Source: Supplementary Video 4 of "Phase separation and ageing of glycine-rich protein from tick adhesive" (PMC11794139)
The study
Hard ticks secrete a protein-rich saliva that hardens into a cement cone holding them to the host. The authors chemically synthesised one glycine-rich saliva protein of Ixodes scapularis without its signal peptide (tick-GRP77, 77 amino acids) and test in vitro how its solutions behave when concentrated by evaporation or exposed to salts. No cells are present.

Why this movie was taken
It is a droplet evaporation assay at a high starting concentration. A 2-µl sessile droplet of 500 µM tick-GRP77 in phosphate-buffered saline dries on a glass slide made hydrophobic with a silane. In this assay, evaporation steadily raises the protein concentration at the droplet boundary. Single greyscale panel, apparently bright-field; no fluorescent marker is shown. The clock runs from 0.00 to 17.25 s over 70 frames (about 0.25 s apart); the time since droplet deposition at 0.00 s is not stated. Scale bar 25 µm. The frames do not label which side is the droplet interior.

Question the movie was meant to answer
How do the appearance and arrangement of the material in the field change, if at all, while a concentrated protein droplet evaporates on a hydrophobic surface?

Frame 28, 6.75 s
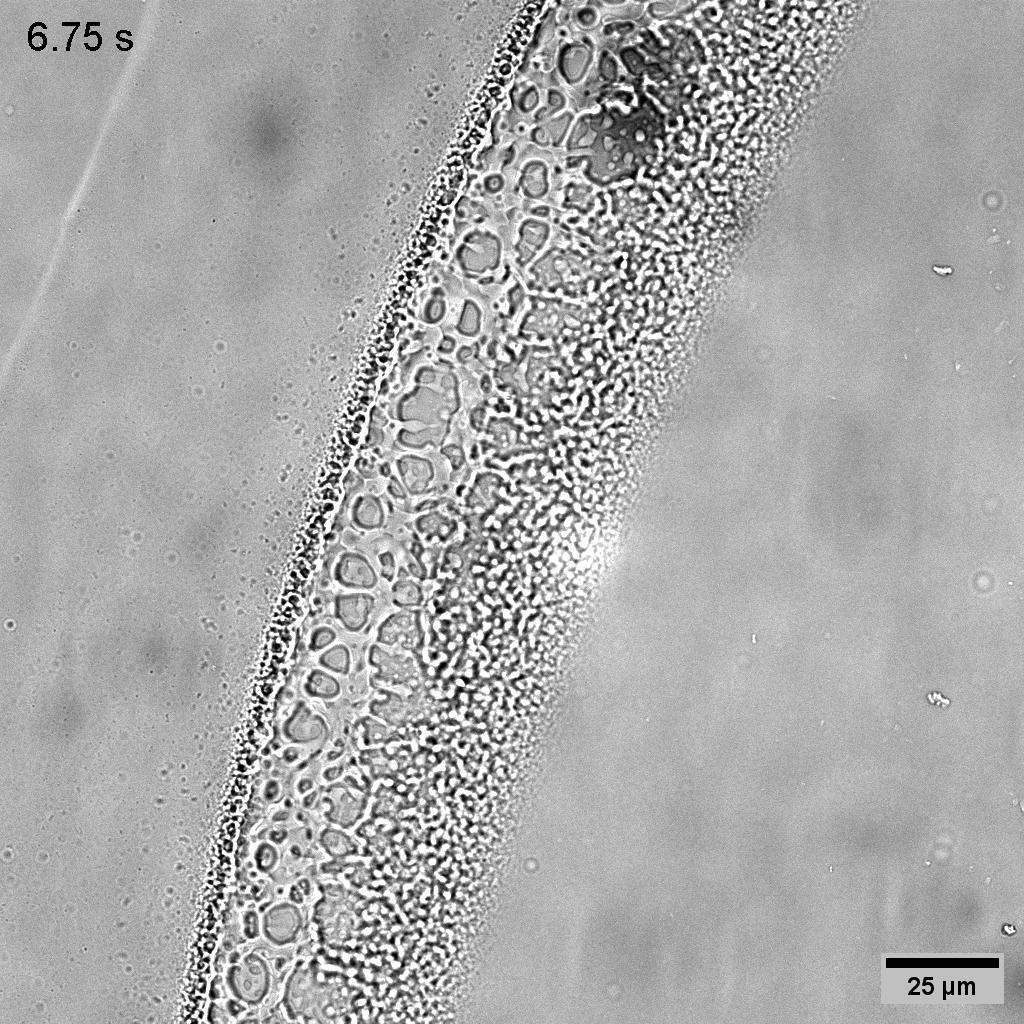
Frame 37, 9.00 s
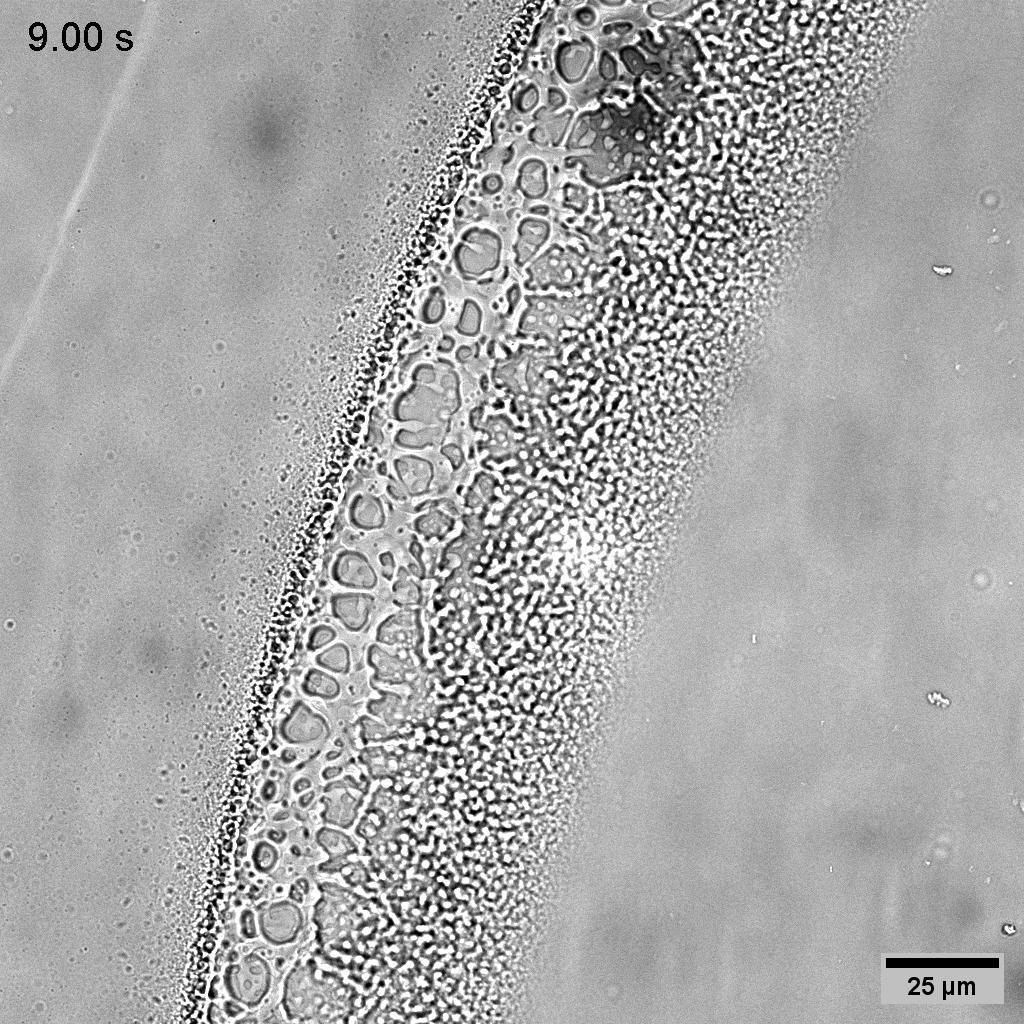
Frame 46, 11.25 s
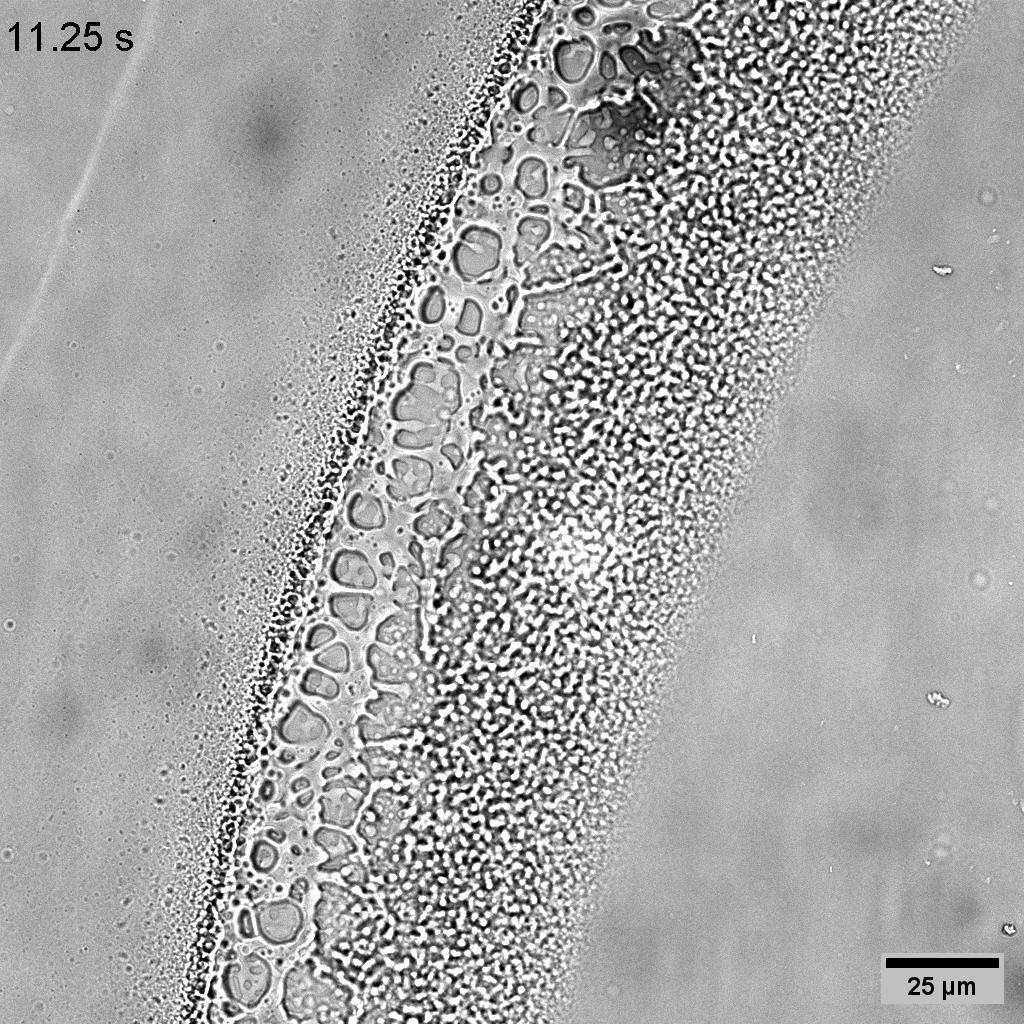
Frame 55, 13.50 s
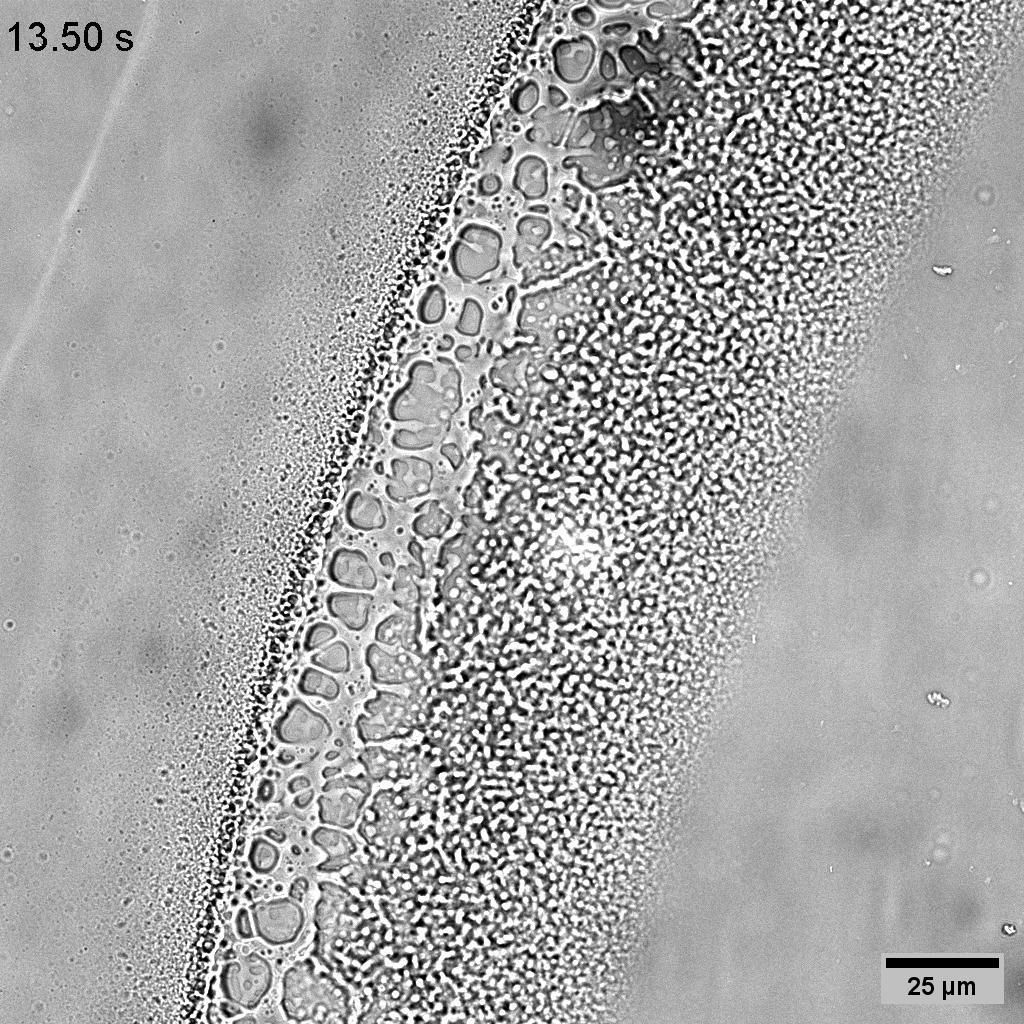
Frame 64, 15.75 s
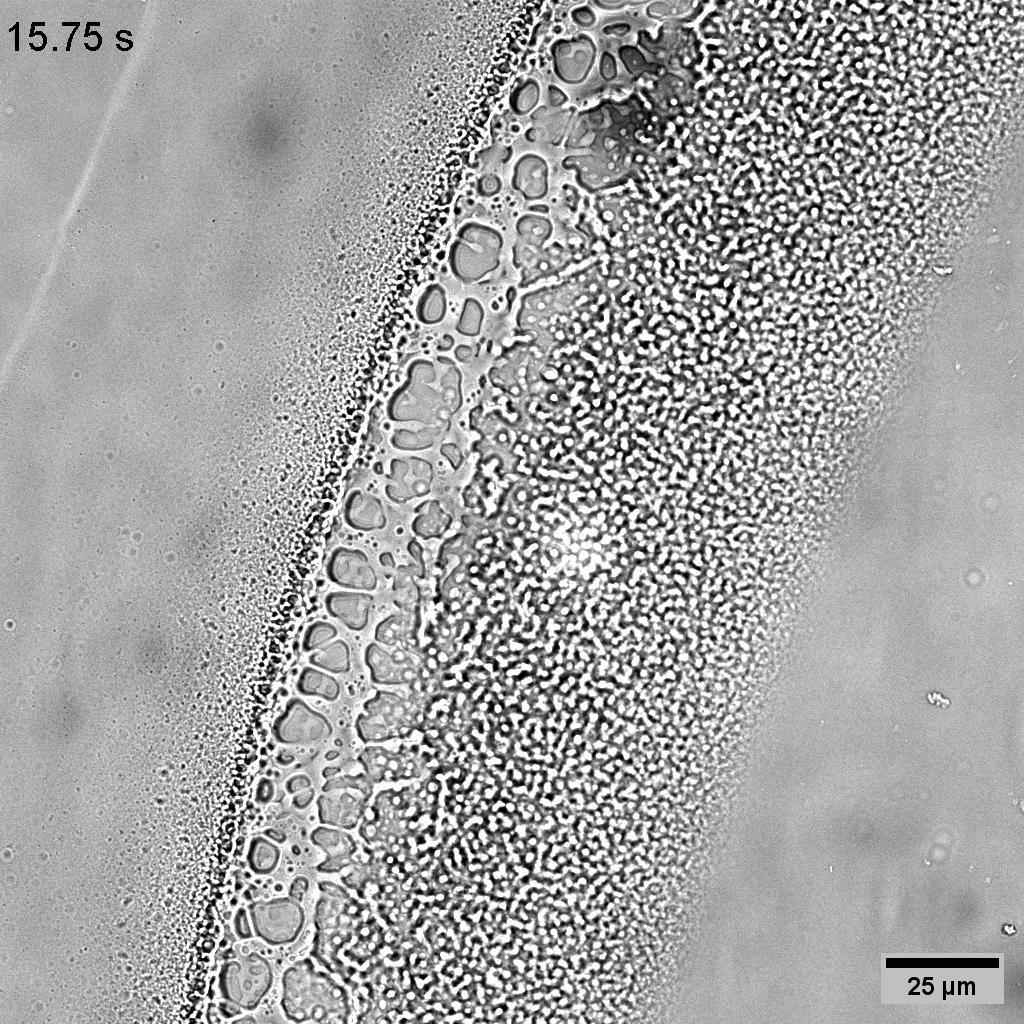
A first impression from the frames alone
A second population of fine specks spreads through the smooth strip, away from the main front, then stops widening. Seen: specks next to the beads are sparse at the start. They multiply and spread outward mainly between about 6.75 and 13.50 s, reach about 22 µm, then grow denser without widening much. Meanwhile the main front moves the opposite way. Established: dilute droplets can nucleate inside a dense phase when conditions change faster than composition can relax. Inference: if the strip is dense protein, drying alone should take water out of it, so new dilute droplets there are unexpected. Rising salt may move the dense-phase boundary to a higher concentration and force the ring to expel water. The fixed limit could mark where the ring is already too dry or too stiff. Salt nuclei and a surface effect remain possible.

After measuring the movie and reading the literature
Fine specks fill a drying protein rim
As a drop of tick-saliva protein dries, over a thousand tiny specks appear within seconds, fixed in place, in the smooth rim beside the main boundary; they may be watery pockets in dense protein, though this was not shown here, and most of their apparent outward spread is the whole zone gaining contrast almost together.

When a drop of this protein dries, protein piles up at its edge as a rim of dense liquid. In Video 4 that rim is most likely the smooth strip left of the beads, while condensates and a network sweep inward at about 4.3 µm/s. The reader saw specks fill the strip. They do, in 12 of 12 stretches of this one rim: dark specks at 2-24 µm rise from 352 to 1605, sharply from about frames 28-31, and the zone ends 21.5-26.5 µm out depending on threshold. The limit is soft, since specks beyond 30 µm also rise from 122 to 207.

Two parts of the description change. The specks do not travel: they keep their positions, and one fixed envelope brightening together explains over 99% of the texture and most of the apparent advance and halt. A true lag survives near the beads, where the rise comes about 2 s earlier in 12 of 12 stretches; beyond 10 µm it is near-simultaneous in 11 of 12. Nor are they clearly a second population: sizes grade into the beads, and sites already dark in frame 1 deepen.

What they are is not settled. The decisive test, protein content, cannot be run on this unlabelled movie. The closest substitute went the wrong way: in Video 1, 105-109 of 150 bright-field-dark specks were slightly brighter in fluorescence. Focus can flip that contrast, so it does not exclude watery pockets, but it does not support them. Dots also occur in the network walls, yet I could not show that they appear in step with the strip. In favour, the authors state that the rim is dense protein interspersed with dilute droplets and show one confocal image at 125 µM, although there the droplets lie nearer the outer edge. Video 1 also shows a speckled zone with a smooth outer band, specks precede salt crystals there, and protein-free buffer and albumin show no speckled rim. I put dilute inclusions at about 60% and protein granules or gel texture at 25%.

Rising salt as the cause, and a dry or stiff zone as the limit, are untested; a fast composition change is a known trigger in other condensates.

Dilute droplets in the rim are already in the source paper. Fig. 5a is a still before the burst, and Fig. 5b shows wall dots without comment; in what I read, the burst is not reported. What remains new is its timing and extent in one drop. Confocal imaging of a labelled 500 µM drop through the burst would decide it.

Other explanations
1. Protein-rich granules or gel-like microstructure (spinodal texture, syneresis): 25%. For: bright and dark peaks are equally dense at the end; bright-field-dark specks are slightly fluorescence-bright in 105-109 of 150 in Video 1. Against: depleted droplets in the paper's confocal image.
2. Surface effect (wrinkled skin, wetting or dewetting droplets): 8%. For: no depth information; condensates of the C-terminal fragment wet glass (Fig. 3d). Against: recurs on untreated glass; no aligned wrinkles.
3. Salt nuclei: 5%. For: salt rises; crystals appear later in Video 1. Against: specks by about frames 195-200, crystals first seen by frames 229-230 and inside the droplet; PBS-only and BSA controls (1 image each) show crystals and no speckled rim.
4. Focus, drift or display artefact: 2%. Against: stable debris patch, no shift, one-sided rise. In Video 1 refocusing does contaminate timing.
Separate from composition: a travelling nucleation front is less well supported than a nearly synchronous rise with a lag of about 2 s over the first 10 µm.

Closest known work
Nearest opened: PMC11794139 (the source): same rim, and dilute droplets named in it; differs in being a static image at 125 µM with droplets nearer the outer edge. Left as new: only the timing, extent and near-synchrony of the specks in one 500 µM drop.
PMC9908939 (opened, passages): composition change faster than relaxation nucleates biopolymer-poor droplets inside condensates; triggered by cooling or added RNA, in separate condensates, not an evaporating rim.
PMC13159163 (opened, passages): dilute voids in poly-rA condensates on cooling.
PMC8160217 (opened, passages): evaporating PEG/dextran, dextran-rich droplets nucleate at the contact line; no dilute inclusions in the rim in those passages.
PMC8954583 (opened, passages): evaporating dextran/PEG with ring domains.
PMC10275875, PMC13648271 (abstract only): vacuoles in DNA droplets by enzymes; salt-mediated microphase separation of Pluronic at a receding contact line.
Ref. 46 of the source, cited for the same inverted rim, was not identified or read and may be closer than any of these.

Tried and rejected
First margin fit lay outside the beads, replaced by one with 1.1 px residual. Travelling front tested against a separable model and largely rejected, with a 12-of-12 near-first lag kept. Advection of specks: rejected. Focus, drift, repeats: rejected here, but refocusing limits Video 1. Video 1 polarity: against the naive dilute reading, inconclusive because of focus. Wall dots: a first strict selection found 0 and crashed; looser ones found 8, 31 and 57 impure candidates with no clear burst, so my earlier 'at about the same time' is withdrawn. Inner front first saturated, redone. The bright line about 71 µm out in 3 of 4 rows may be the contact line or a scratch. Searches for ref. 46 found nothing matching.

